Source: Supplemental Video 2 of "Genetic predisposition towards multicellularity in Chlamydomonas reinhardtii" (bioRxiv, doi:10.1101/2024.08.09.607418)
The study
The authors mixed ten strains of this normally single-celled alga in equal proportions and kept replicate populations for 40 weekly transfers (about 600 generations), either with the predatory protist Paramecium tetraurelia or under selection for fast settling. Isolates were picked from plates, screened by microscope for cells in groups, re-plated and compared with founder strains.

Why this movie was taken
Ancestral and evolved strains were filmed growing in liquid TAP medium, without predators, in wells of a 96-well plate. Supplemental Videos 2-7 show isolates from predator-exposed populations; this is one of them. The file does not name the strain; by the order of strains in the paper it may be PS09-32-A, but this is unsure. Single panel, transmitted light, grey-scale, no fluorescent marker, 200x magnification, field near the centre and bottom of the well. One image every 30 min for a stated 72 h (142 frames here). No clock or scale bar.

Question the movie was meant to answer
How do cell groups in this isolate form and change during growth: by cells coming together, by division without separation, or otherwise?

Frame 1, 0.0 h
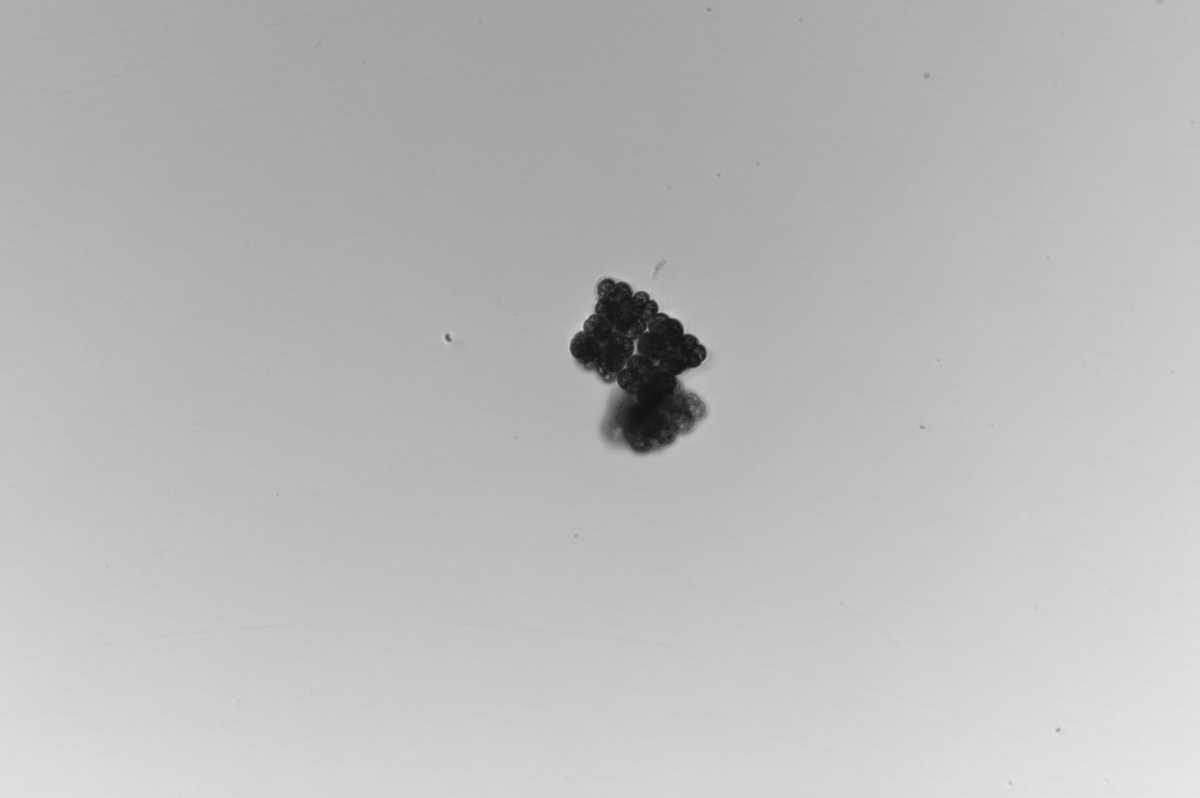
*Chlamydomonas* is normally a single haploid cell with two flagella, one large cup-shaped chloroplast and a glycoprotein wall. It is known to divide by multiple fission: a cell enlarges several-fold, divides rapidly two or more times inside the mother wall, then secretes a lytic enzyme that dissolves this wall and frees swimming daughters. Groups can therefore arise if daughters stay held by undigested wall or matrix, or if separate cells stick together. Being in a group could protect cells from a predator such as *Paramecium*, which swallows prey of limited size. Here no predator is present, and acetate and nutrients in TAP support growth, so the movie tests whether this isolate builds groups on its own, and how.

The isolate starts as one multicellular group: at least a few tens of rounded, densely pigmented units packed into several lobes, one of them at another depth and out of focus. The rim units differ in size, and the larger ones are about twice as wide as single cells in the companion movie of the presumed ancestor. Some are therefore probably grown mothers or packets of daughters inside one mother wall, not single young cells. The lobes resemble such packets that failed to separate, but one frame cannot exclude clumping. No free cells are evident nearby, so recruitment from this field would have little to draw on; cells could still arrive from elsewhere in the well.

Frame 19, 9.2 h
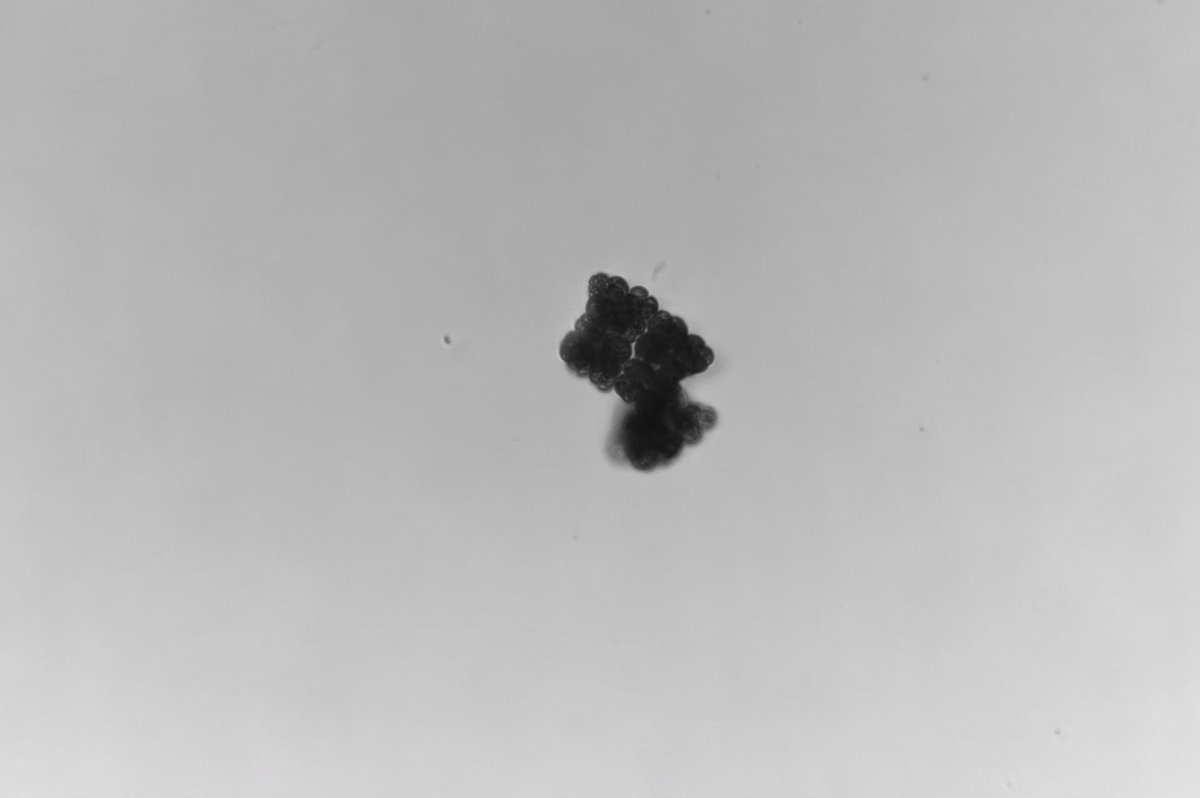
The group is growing from within: its cells are probably enlarging in the G1 growth phase, taking up acetate and fixing carbon, and nothing joins from outside. The cluster swells gradually, by roughly a tenth in length and width, while the lobes keep the same neighbours and the small gap between them persists. Clumping would have added cells in steps from the medium, and no cell is seen arriving, so this interval favours growth of attached cells over aggregation.

Individual rim cells look slightly larger, and a few at the upper tip look more finely subdivided, which may be early divisions inside mother walls, but the dense pigment hides most of the interior. No daughters swim away. That fits cells held by wall or matrix, though it is not yet a test of failed hatching, because no completed division is clearly resolved. The lower lobe extends outward too, but it is out of focus, so some of that may be tilting.

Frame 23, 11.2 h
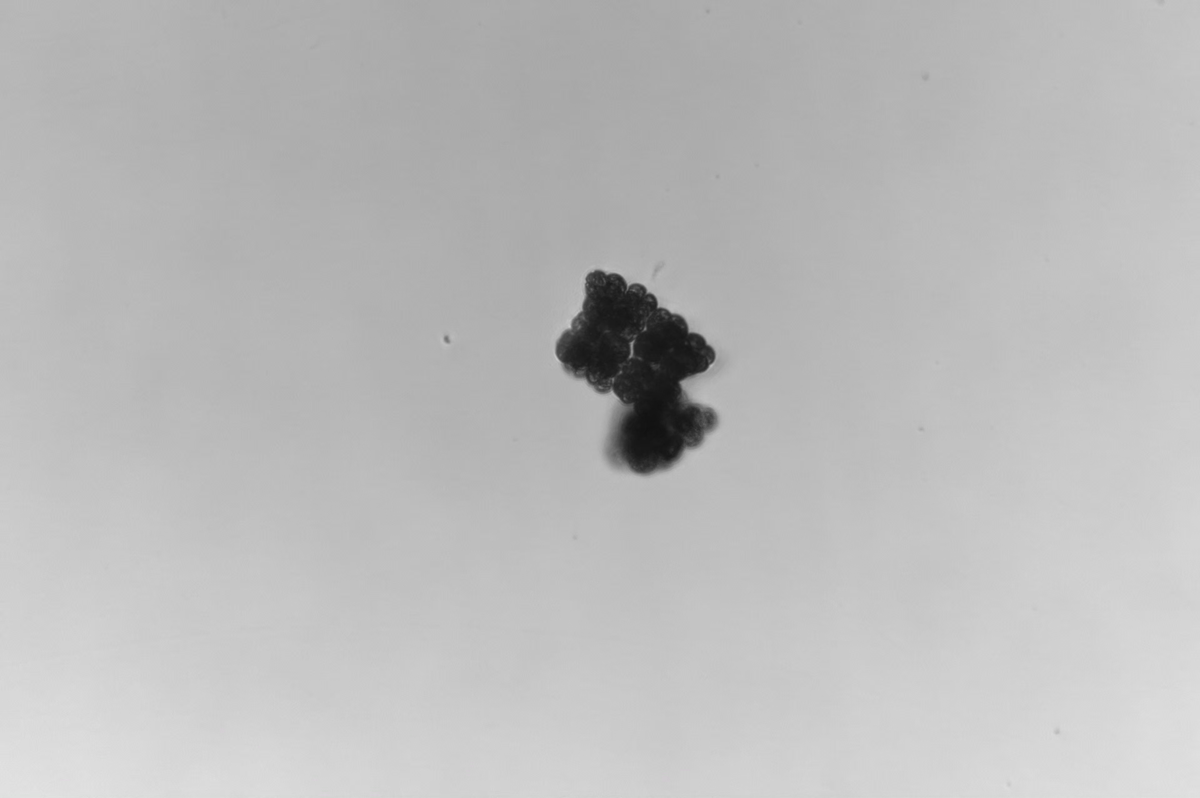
The attached cells keep growing slowly, and the group adds only a few percent to its length and width in two hours. The outer lobes edge outward gradually, with no sudden step. Such smooth expansion fits cells building biomass in G1. Multiple fission alone would mainly partition existing volume inside the mother wall, so divisions could be under way without changing the outline much. Rim cells still look rounded and internally textured, but no mother cell can be followed through a cleavage.

The lobes hold the same arrangement around the persisting gap, so the links between cells withstand this growth. The group also neither drifts nor turns noticeably, which suggests its cells are not propelling it with flagella; they may be walled in and non-motile, or the mass may simply be too heavy or stuck to the well. No cell is seen joining or leaving, although a fast swimmer could cross unseen between half-hourly images.

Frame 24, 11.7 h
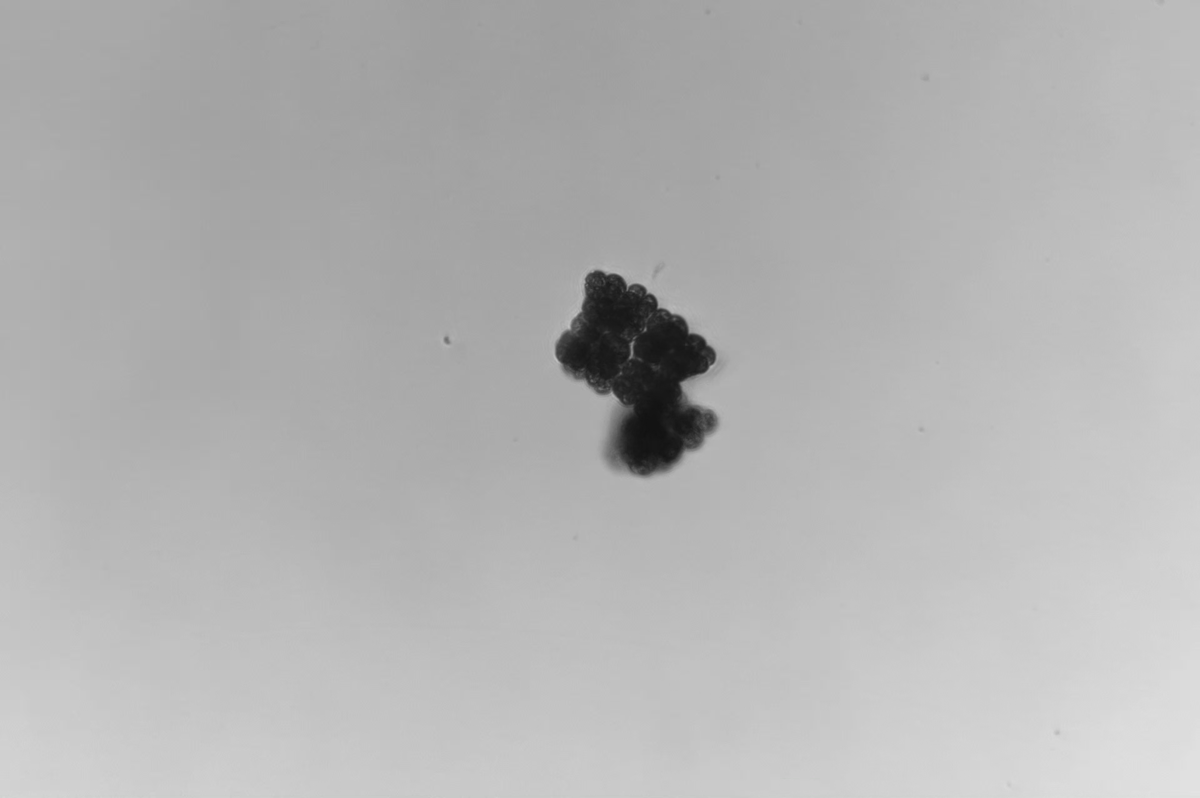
The group does not visibly change in this half hour: the same lobes surround the same gap, the rim cells keep their places, and any growth is too small to separate from frame-to-frame variation. That is expected if most cells are in G1, since *Chlamydomonas* in acetate medium usually takes many hours to grow enough to divide. A single round of fission, by contrast, is known to take roughly half an hour to an hour, so a synchronous burst of divisions and hatching would probably have altered the rim. None is seen, although divisions inside the dense lobes could be hidden.

The surrounding medium still holds no recognisable algal cells, only tiny specks that stay in place and are much smaller than the group's cells. The group is therefore neither visibly shedding daughters nor recruiting neighbours, but so short an interval adds little to the case against aggregation.

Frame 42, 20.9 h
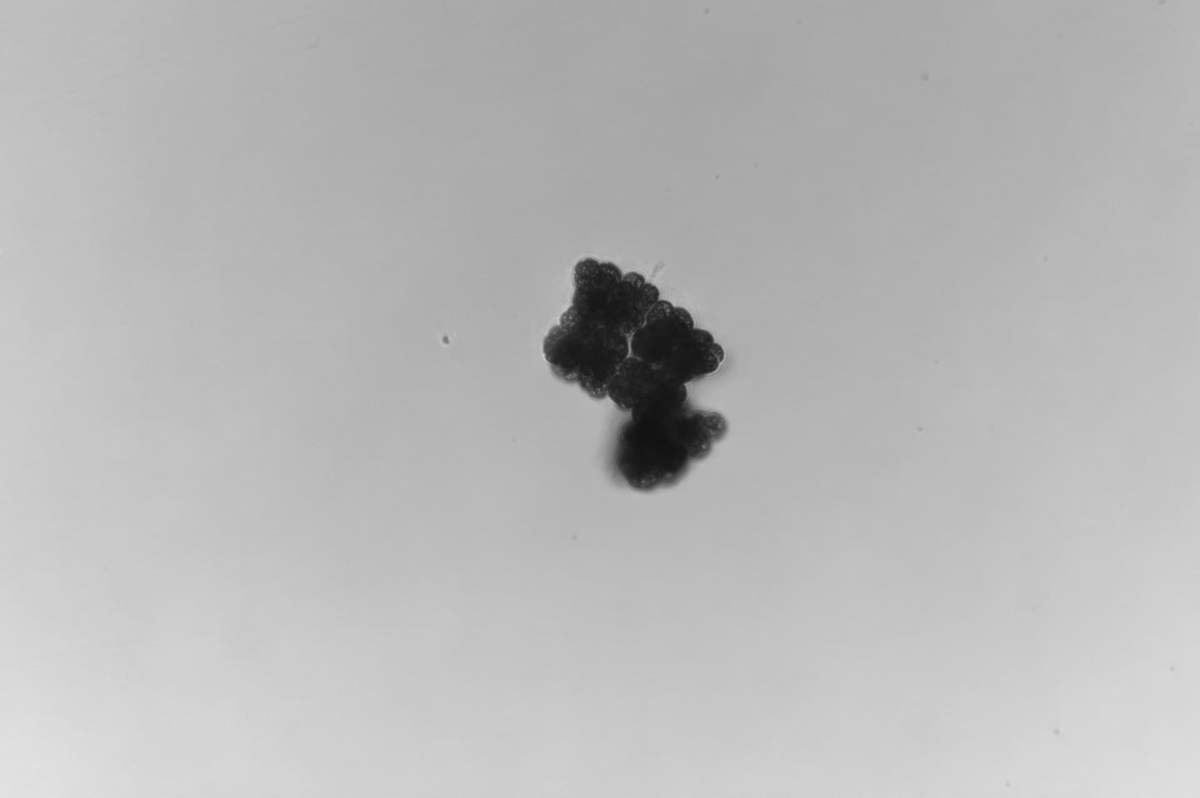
The group keeps growing from within at a slow, steady pace, gaining roughly 13% in both length and width over nine hours, with no step that would mark a cell or clump joining. The lobes push outward on opposite sides yet keep their neighbours and central gap, so the whole attached mass is expanding rather than drifting.

If depth grows in proportion, volume has risen about 1.4-fold here and roughly doubled since the start. That is slower than *Chlamydomonas* usually grows in acetate medium, perhaps because inner cells are shaded or short of nutrients, though a flat projection makes this rough.

With that much growth in a group of mixed cell sizes, some mothers have probably divided, yet no daughters are seen swimming free. This favours retention by mother wall or matrix more than the earlier intervals did. Several rim cells look granular or partitioned, but starch could look similar, and no cleavage can be followed.

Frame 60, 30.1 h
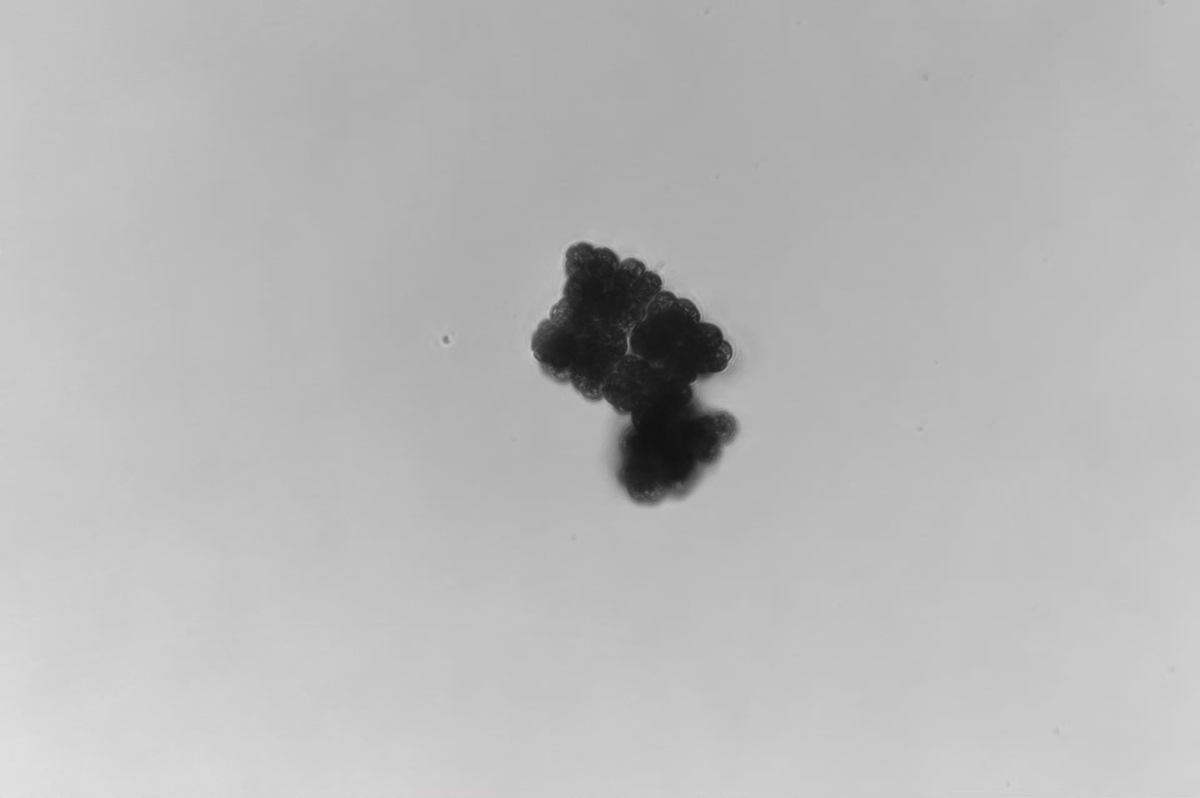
The group keeps growing from within without clearly slowing: its attached cells add about 12-13% to both length and width in nine hours, nearly the same fraction as in the previous nine. If depth scales too, volume has risen about 1.4-fold here, with a doubling time near 19 hours, and roughly threefold since the start. This steady relative rate weakens my earlier idea that shading or nutrient shortage inside the group limits growth, since either should bite harder as the mass enlarges.

The lobes spread apart smoothly around the same gap, with no step from an arriving cell or clump and no piece lost. The rim units enlarge in step with the group: several that can be followed from the start are now roughly 1.3 to 1.7 times as wide, and their interiors look more finely granular. Swelling units that keep their places fit mother-walled packets whose cells grow, and probably divide, inside. Growth of undivided mothers could still explain part of this, because *Chlamydomonas* can enlarge more than tenfold in volume before dividing (PMC4841777), and dense pigment hides any cleavage. No free daughters are seen, so clonal retention remains favoured over aggregation.

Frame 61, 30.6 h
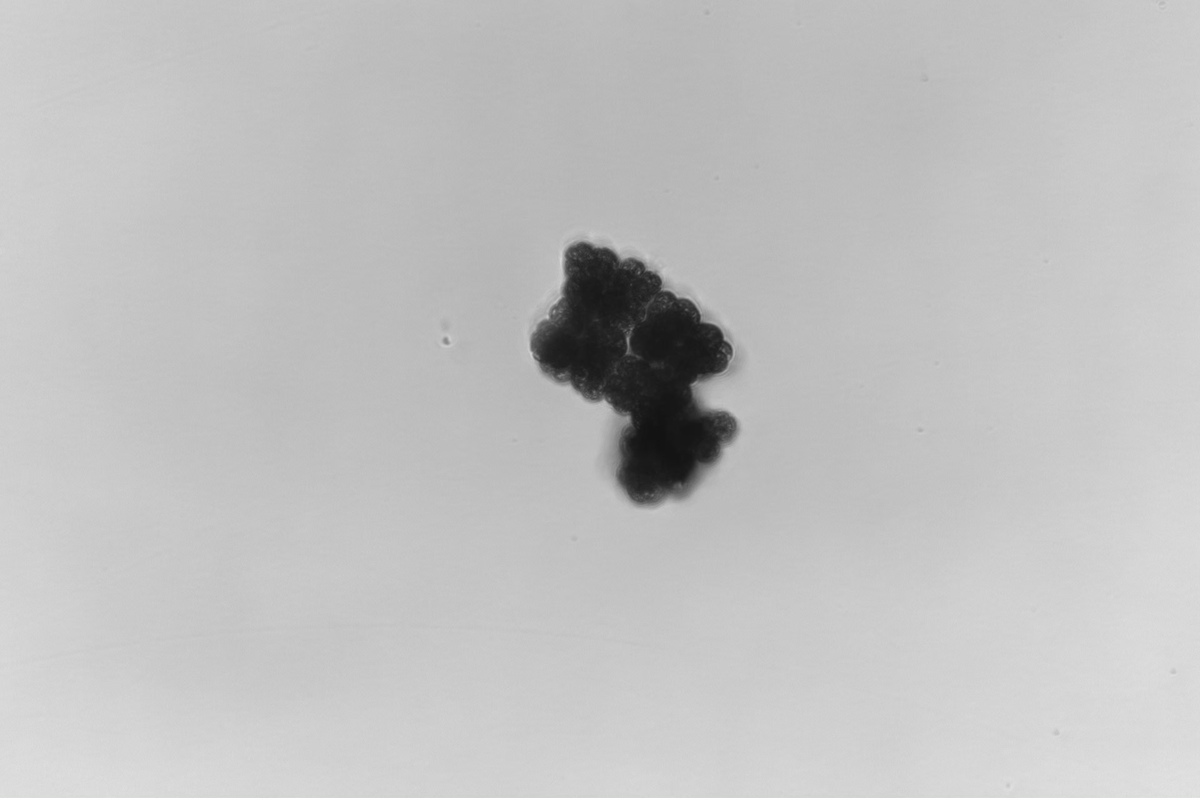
The group does not visibly change in this half hour: its lobes keep the same neighbours and central gap, and the rim cells can be matched one for one. That is what slow growth from within predicts. At the rate of the previous nine hours, the attached cells would add under 1% to the group's length, too little to detect here. The cells look slightly darker against a brighter background, but this is an illumination shift, not evidence of more chlorophyll.

The unchanged rim argues against a synchronous burst of division and hatching among the visible outer cells, so any divisions are probably staggered between cells or hidden in the dense interior. No free algal cell appears in the medium and none joins the group. So short an interval adds little to the case for retained daughters over aggregation.

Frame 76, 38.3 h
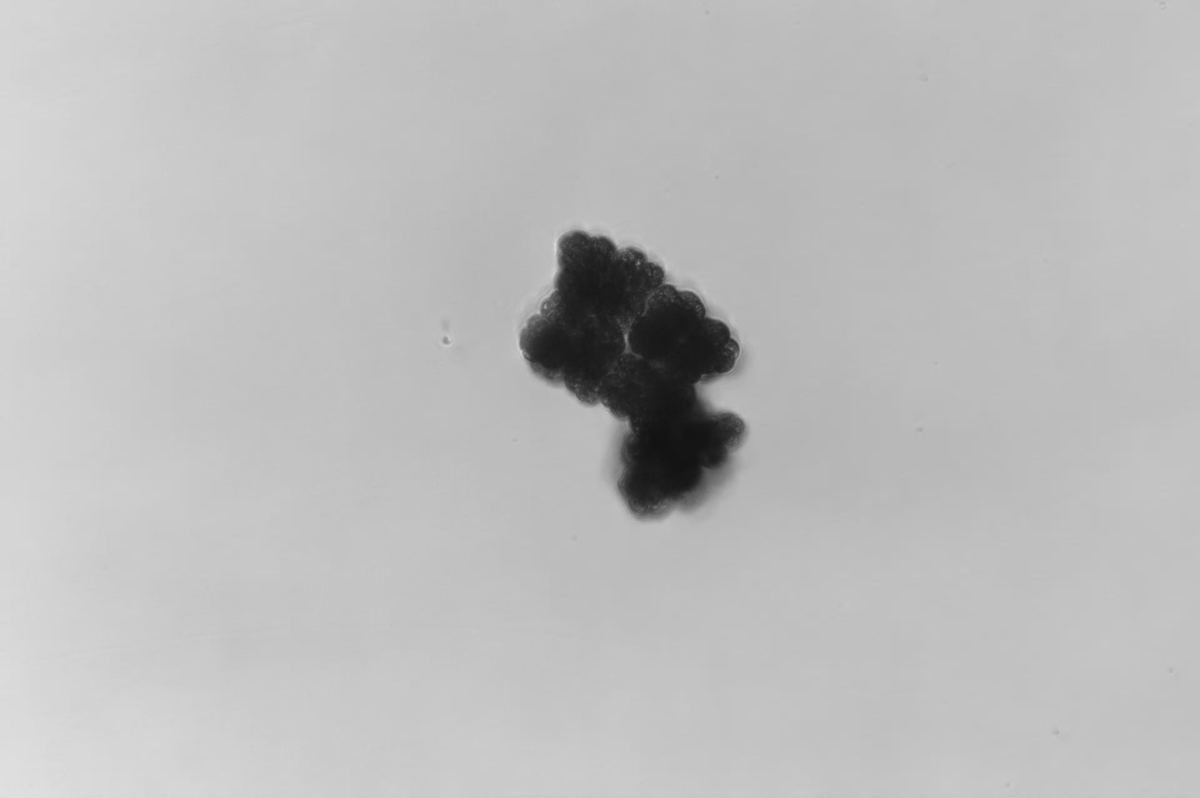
The attached cells keep adding biomass, and the group gains about 10% in length and width in eight hours, a little below its earlier relative rate. If depth follows, volume is up roughly 1.3-fold, and about fourfold since the start, which implies a doubling time near 20 hours over this interval. The lobes widen as densely pigmented masses rather than being pushed apart by clear material, so growing cells, not just swelling matrix, probably account for most of the expansion.

The outline advances gradually on opposite sides, with no cell or clump arriving. The narrow neck to the lower lobe also holds, so the group is not yet fragmenting into smaller groups. A faint deeper fringe now spreads from that lobe's outer side, perhaps because it is thickening or shifting in depth.

The rim units keep widening with the group, and the clearest one is now about twice its starting width, which means several-fold more volume. Several hold more than one pale patch inside a single rounded outline. That is what a packet of daughters kept in a stretched mother wall would look like, so division with retention is increasingly likely, though no individual cleavage or wall is resolved and starch or pyrenoids could also give pale patches.

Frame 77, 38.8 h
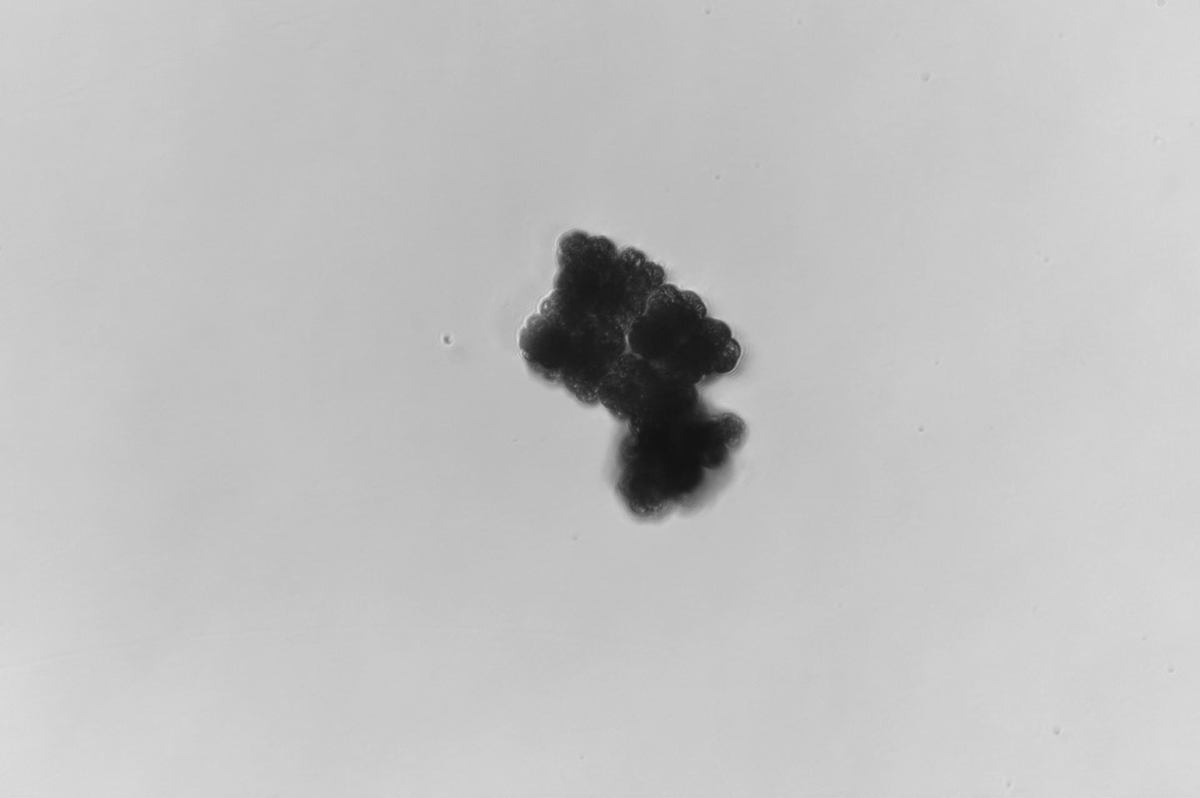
The group does not visibly change in this half hour. Its rim cells keep their places and outlines, the gap between the lobes persists, and the narrow neck still holds the lower lobe. At the recent pace, the attached cells would add well under 1% to the group's length, so growth could continue undetected. The brighter background and crisper edges reflect illumination or contrast, not a change in the cells.

No rim cell visibly splits or hatches, which again fits divisions that are staggered or hidden inside the dense mass. The medium contains only the same tiny, stationary specks, far smaller than the group's cells, so neither released daughters nor recruits are evident. This leaves retained daughters favoured without adding much to the case.

